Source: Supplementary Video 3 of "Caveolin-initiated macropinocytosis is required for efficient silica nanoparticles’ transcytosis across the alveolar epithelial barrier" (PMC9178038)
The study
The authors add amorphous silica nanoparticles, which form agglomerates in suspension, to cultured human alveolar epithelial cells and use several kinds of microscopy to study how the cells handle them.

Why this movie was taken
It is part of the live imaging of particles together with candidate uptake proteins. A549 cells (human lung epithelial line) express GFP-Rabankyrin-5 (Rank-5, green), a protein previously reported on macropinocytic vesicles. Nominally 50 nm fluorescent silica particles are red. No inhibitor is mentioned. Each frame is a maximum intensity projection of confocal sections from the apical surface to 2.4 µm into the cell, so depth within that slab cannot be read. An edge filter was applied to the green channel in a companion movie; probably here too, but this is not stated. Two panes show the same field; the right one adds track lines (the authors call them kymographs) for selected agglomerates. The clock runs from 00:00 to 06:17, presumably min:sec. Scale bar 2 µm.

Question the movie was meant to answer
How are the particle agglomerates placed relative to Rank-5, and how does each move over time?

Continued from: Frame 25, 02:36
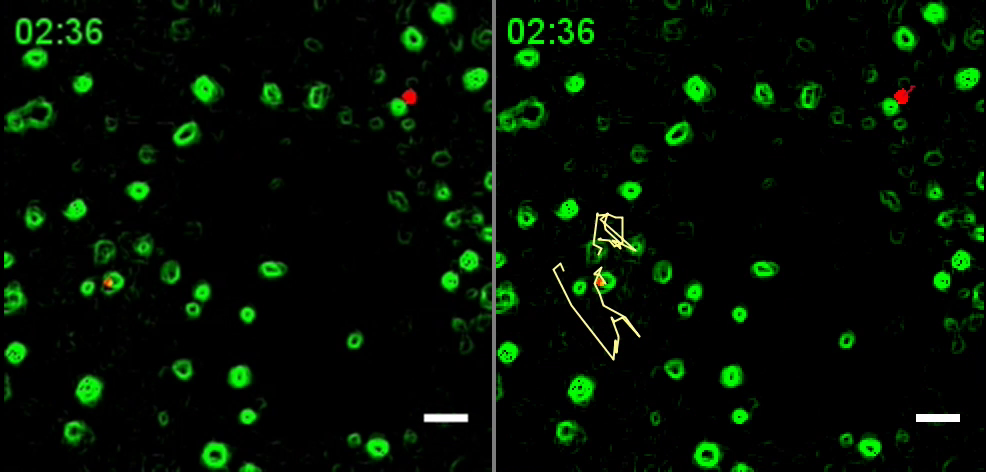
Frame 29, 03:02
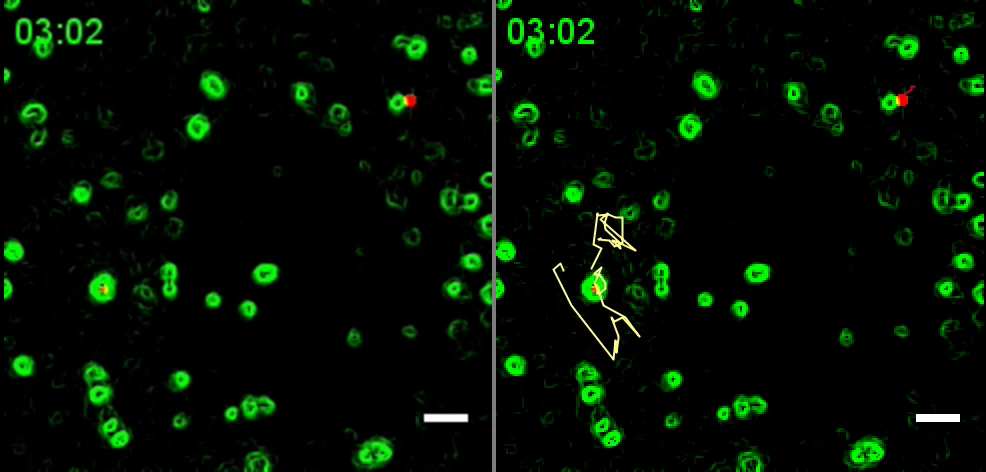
The cell now appears to fuse Rank-5 vesicles around the larger agglomerate, the strongest case for fusion so far. The compact neighbour closes on the carrier by 02:42. By 02:49 the two form one curved outline with the particle in its lower part, and by 02:55 they have rounded into a brighter body. The smaller agglomerate's vesicle approaches from above with its faint particle, touches this body at 02:55 and is no longer separate at 03:02. A single Rank-5 vesicle about 1.2–1.3 µm across remains, its visible cargo near the centre. Sequential homotypic fusion, which Rab5 effectors promote in other work, would pool both cargoes. The second merger rests on one frame, however, and overlap could mimic it: an elongated vesicle nearby resolves back into separate rings. At 02:36 I said the two cargo vesicles stayed apart; that probably no longer holds.

The third agglomerate keeps a compact Rank-5 ring against it for about 26 s, with overlapping edges. That weakens my "uncoupled" reading, but suggests attachment or docking, not enclosure.

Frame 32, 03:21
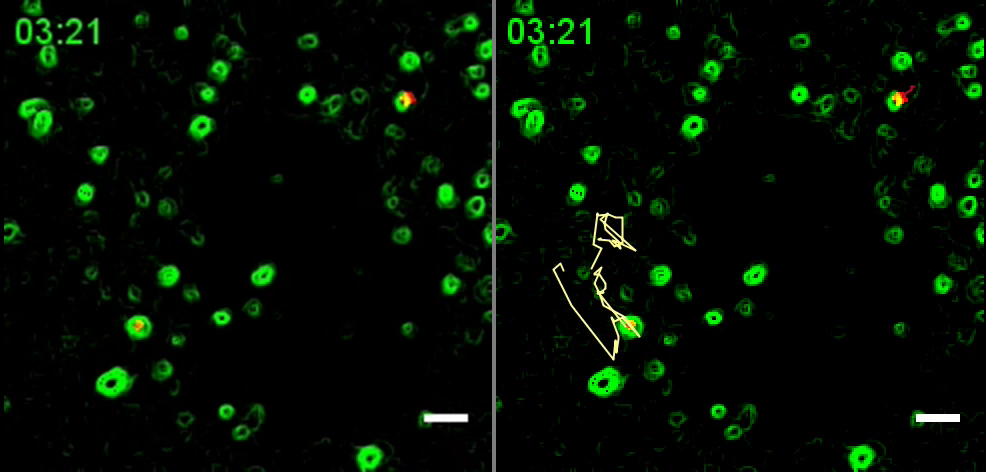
The cell holds the larger agglomerate's carrier almost still for 13 s, then moves cargo and Rank-5 membrane together by about 2.2 µm in 6 s, near 0.35 µm/s, back along its earlier route. This is another pause-then-run that suits microtubule motors. The carrier stays single and about 1.1–1.2 µm across, supporting fusion with the compact neighbour. The second merger at 03:02 is now less secure: a dim ring touches the carrier at 03:15 and stays behind near the smaller cargo's last track point. It could be that vesicle, a fission product or an unrelated vesicle; no particle shows in it.

Nearby, a row of Rank-5 vesicles fuses more convincingly. One ring abuts an hourglass-shaped pair, then a single vesicle roughly 1.5 µm across, with one lumen, persists for two time points.

The third agglomerate moves only about 0.2 µm, while the Rank-5 vesicle against it overlaps it more broadly. Firmer association or uptake is possible, but enclosure remains unproven.

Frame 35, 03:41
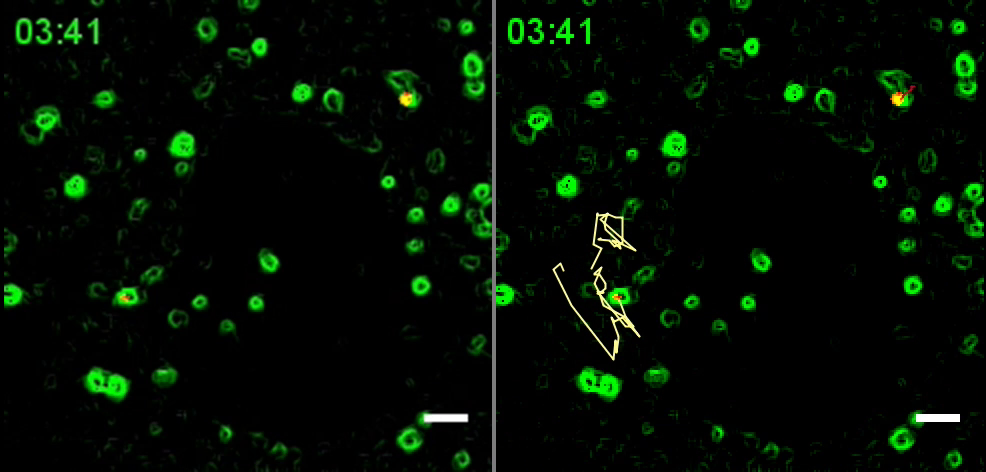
The cell pauses the larger agglomerate's carrier for about 7 s, then reverses it: cargo and Rank-5 membrane move together by roughly 0.9 µm and then 0.65 µm, about 0.1 µm/s. Another slow, stop-and-go reversal fits weak or competing motor pulling, though cytoplasmic jostling remains possible. The particle shifts from the middle to one edge of the ring, which becomes smaller and flatter, so the vesicle may be rotating, deforming or partly leaving the slab.

The nearby fusion I called convincing at 03:21 now looks doubtful. That large vesicle is two-lobed at 03:28, elongated at 03:34 and two joined rings at 03:41, so docking with changing overlap fits better, although fission is possible. Another Rank-5 pair also stays in contact throughout without merging.

The third agglomerate barely moves, but now overlaps Rank-5 almost completely. A ring nears it by 03:34, and a dim, angular outline then adjoins it, perhaps a deforming or docking vesicle. Because it is the agglomerate that stays put, a vesicle passing beneath it would look the same; enclosure is still unproven. No smaller-agglomerate signal is discernible.

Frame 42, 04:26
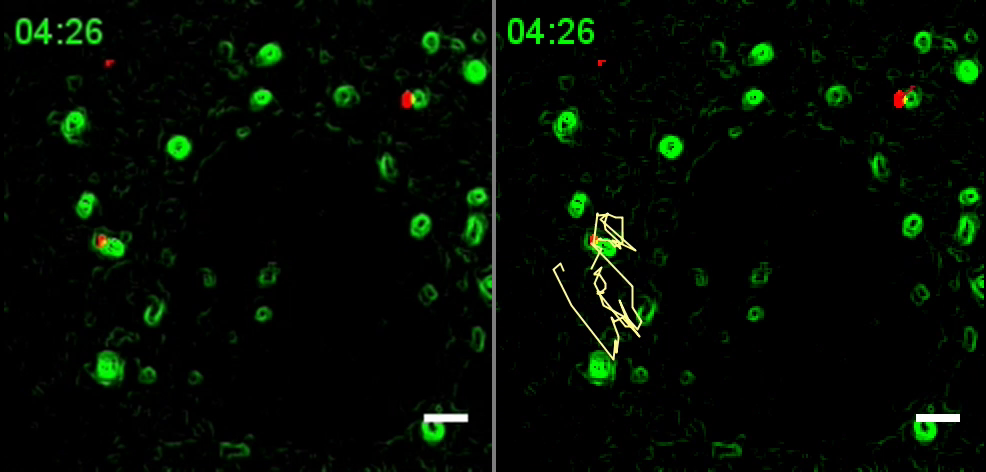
The cell first keeps moving the larger agglomerate downstream with its Rank-5 vesicle, about 1.8 µm in 13 s. It then turns the pair back upstream, slows to roughly 0.4 µm per step, and by 04:26 has shifted them about 2.6 µm in 6 s, near 0.4 µm/s. Another slow-then-fast sequence suits renewed motor pulling. The particle lies within the ring from 04:07 to 04:20 but ends on the vesicle's leading edge, perhaps in a dim lobe, so continued enclosure is likely rather than shown.

The third agglomerate does not move, yet its near-complete overlap with Rank-5 lasts only until about 03:54. The vesicle then becomes smaller and lies beside it, largely uncovering the particle. That weakens stable uptake and favours reversible contact or chance overlap.

The joined pair alternates between one ring with a single lumen (about 1.4 µm across at 03:47, again at 04:13) and a divided outline (04:07 and 04:20). Two docked vesicles turning about each other, and stacking along the viewing axis at times, explain this better than stable fusion.

Across the cell, bright Rank-5 rings fall from about 23 to 14 and the central region nearly empties. Vesicles leaving the slab, the slab itself shifting or Rank-5 loss could each cause this.

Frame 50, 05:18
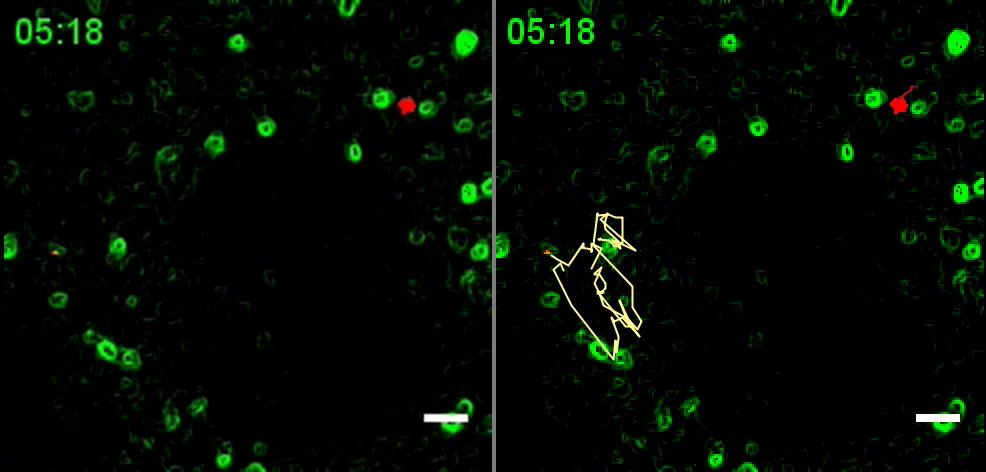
The cell first keeps the larger agglomerate nearly in place inside a Rank-5 vesicle, then carries it sideways as its signal shrinks. From 04:33 to 04:59 the particle again lies within the ring, shifting only about 0.5 µm. The leading-edge position at 04:26 was therefore temporary, and enclosure is better supported. A second vesicle touches the carrier from below by 04:52 without visible fusion.

The ring dims by 04:59. At 05:05 the cargo has moved about 1.3 µm, still within dim Rank-5 membrane and with a compact vesicle pressed against it, so the sideways shift begins with the carrier. At 05:12 the shrunken signal has no clear ring, the nearest bright vesicle lying almost 1 µm away; at 05:18 only a faint ring fragment accompanies it. The carrier has probably sunk toward the slab's lower limit, but Rank-5 loss during maturation, partial particle loss or a mistaken track would also fit.

The third agglomerate barely moves. Rank-5 overlaps it almost completely at 04:52–04:59, then uncovers it, leaving it between two separate vesicles. This second reversible overlap argues further against stable uptake there. The joined Rank-5 pair shows two lumens at 04:33–04:39 and a dumbbell outline at 04:46, which again favours docking over fusion.

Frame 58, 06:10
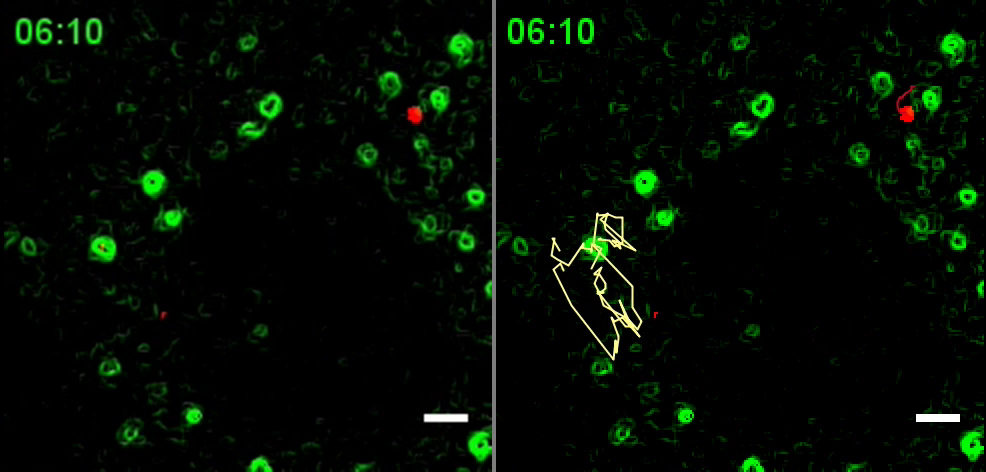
The cell still keeps the larger agglomerate with Rank-5 membrane. By 05:25 the particle lies at the centre of a bright ring about 1 µm across, roughly 1 µm from its 05:18 position. This makes the permanent Rank-5 loss or release I considered at 05:18 unlikely; a temporary descent toward the slab's lower limit fits better. By 05:38 cargo and vesicle have shifted back almost 1 µm, and both have dimmed.

The particle disappears at 05:44 as its track ends, but untracked signals suggest that the vesicle travels on. A weak particle signal lies in a dim ring near the endpoint at 05:51; a bright ring about 0.9 µm across holds a faint particle at 05:57, more than 1 µm away; and at 06:10 a bright vesicle about 1.5 µm farther on contains a particle. Only 06:04 lacks a clear particle. One carrier bobbing in and out of the slab is therefore the likeliest reading, though another agglomerate is not excluded. A separate particle speck, with no clear ring, shows at nearly the same spot at 05:57 and 06:10.

The third agglomerate stays put until about 05:44, then drifts roughly 0.45 µm by 06:10. No vesicle encloses it or visibly moves with it, so passive displacement remains most plausible.

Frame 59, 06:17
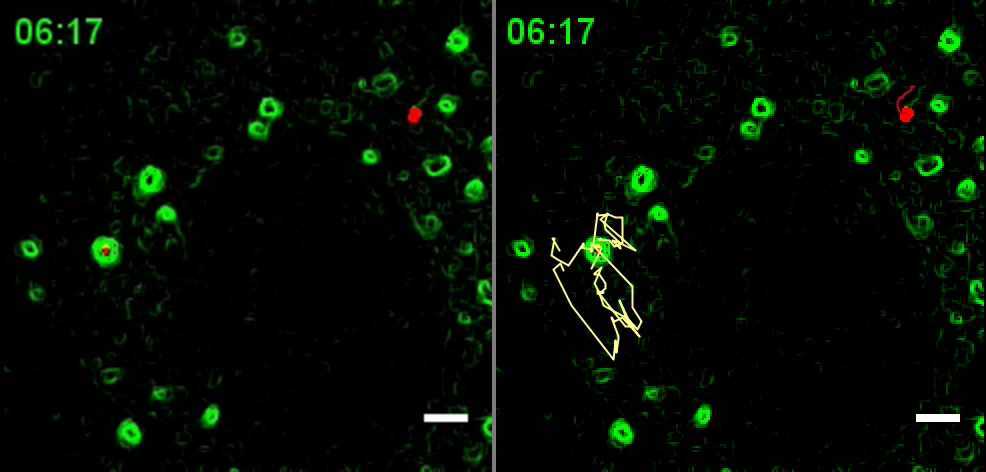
The cell ends the movie with an agglomerate held near the centre of a nearly stationary Rank-5 vesicle. Particle and membrane shift less than 0.2 µm in 7 s, while the particle signal strengthens and the ring broadens from about 1.1 to 1.3 µm. The vesicle has probably risen further into the slab, making its cargo easier to see. The 06:10 signal was therefore not a one-frame speck. The vesicle sits on the larger agglomerate's earlier route, and the sightings at 05:51 and 05:57 lead toward it, which suits a returned carrier; the track never resumes, so a different agglomerate remains possible. The separate speck outside any ring is not visible, as at 06:04, so it may only have left the slab again.

The third agglomerate stays put as its closest Rank-5 neighbour shifts about 0.4 µm away and another becomes broad and dim. Across the movie, then, one agglomerate repeatedly travels with Rank-5 membrane in stop-and-go runs, as luminal cargo would, whereas the third makes only passing contact. Projection alone cannot prove enclosure, but depth sections of this cell from about the movie's start show the larger agglomerate inside a Rank-5 vesicle and the third at the apical surface.

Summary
Rank-5, reported on early endosomes and macropinosomes in other work (PMC514490), marks a population of ring-like vesicles that this A549 cell moves, brings into contact and perhaps fuses. The larger of two Rank-5-associated agglomerates starts inside a ring (00:00). It runs with Rank-5 membrane at about 0.3–0.5 µm/s (00:13–00:26), reverses, then alternates pauses, slow steps and reversals, with further fast runs near 03:21 and 04:26. Such runs, pauses and reversals occur when dynein and kinesin share a vesicle (PMC10662051), but no motor or filament is labelled here. Actomyosin may also contribute: in a companion movie, particle compartments near the base of A549 cells hardly move under the myosin II inhibitor blebbistatin. The smaller agglomerate also shifts with a vesicle, but its signal is intermittent and its track ends around 03:02, where the two carriers may have merged. Several apparent fusions later came apart, so docking or overlap is often as likely. The larger agglomerate fades at 05:44; faint sightings at 05:51 and 05:57 lead toward the particle centred in a ring at 06:10–06:17, which is probably the same one. The third agglomerate drifts slowly, about 1.3 µm net, while Rank-5 vesicles come and go around it.

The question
The movie answers this largely for three agglomerates. The larger lies within a Rank-5 outline at 00:00, 00:58, 02:03 and 03:21, and its track shows ring and cargo repeatedly changing position together, as expected for luminal cargo. The smaller agglomerate probably does the same, at ring centre or edge, but its cargo often cannot be seen. The third lies outside any ring at 00:00, 00:58, 02:03 and 06:17, overlaps Rank-5 strongly but temporarily (03:28–03:54 and 04:52–04:59), and moves slowly and independently. The projection alone cannot prove enclosure, but a depth series of the same cell, matching the first frame, shows both inner agglomerates inside Rank-5 outlines in single sections and the third only in the most apical section. That fits the authors' caption, which places it at the apical surface. No frame shows an uptake event, and three agglomerates cannot show what is typical.

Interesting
1. Bright Rank-5 rings become much sparser: about 41 at 00:00, 32 at 03:02 and 14 at 06:17, with most of the fall before 04:20 and the central region finally empty. In the depth series, central vesicles lie mainly in the deeper sections, while the apical agglomerate's signal grows about threefold during the movie. A slab shifting toward the apical side would explain both, although cell movement, Rank-5 loss, bleaching or particles joining the agglomerate could contribute. I am confident of the decline, and only moderately of this cause. Full-depth imaging with a focus marker and particle-free controls would test it.

2. Vesicles often join and then separate, including the smaller cargo's oval (01:18–01:31) and a large pair that alternates between one ring and two (03:15–04:46). This could be reversible tethering, partners turning about each other or kiss-and-run exchange; my confidence is moderate for contact, low for exchange. Fast volumetric imaging with lumenal dyes of two colours would separate mixing from overlap.

3. The third agglomerate repeatedly meets Rank-5 without travelling with it. Its apical position at the start makes vesicles passing beneath it the likeliest reading; later invagination or entry into a Rank-5-negative compartment is not excluded. Weak coupling is fairly sure; whether it is still outside is not shown by this movie. A membrane-impermeant quencher of the particle dye, plus a plasma-membrane marker, would settle this.

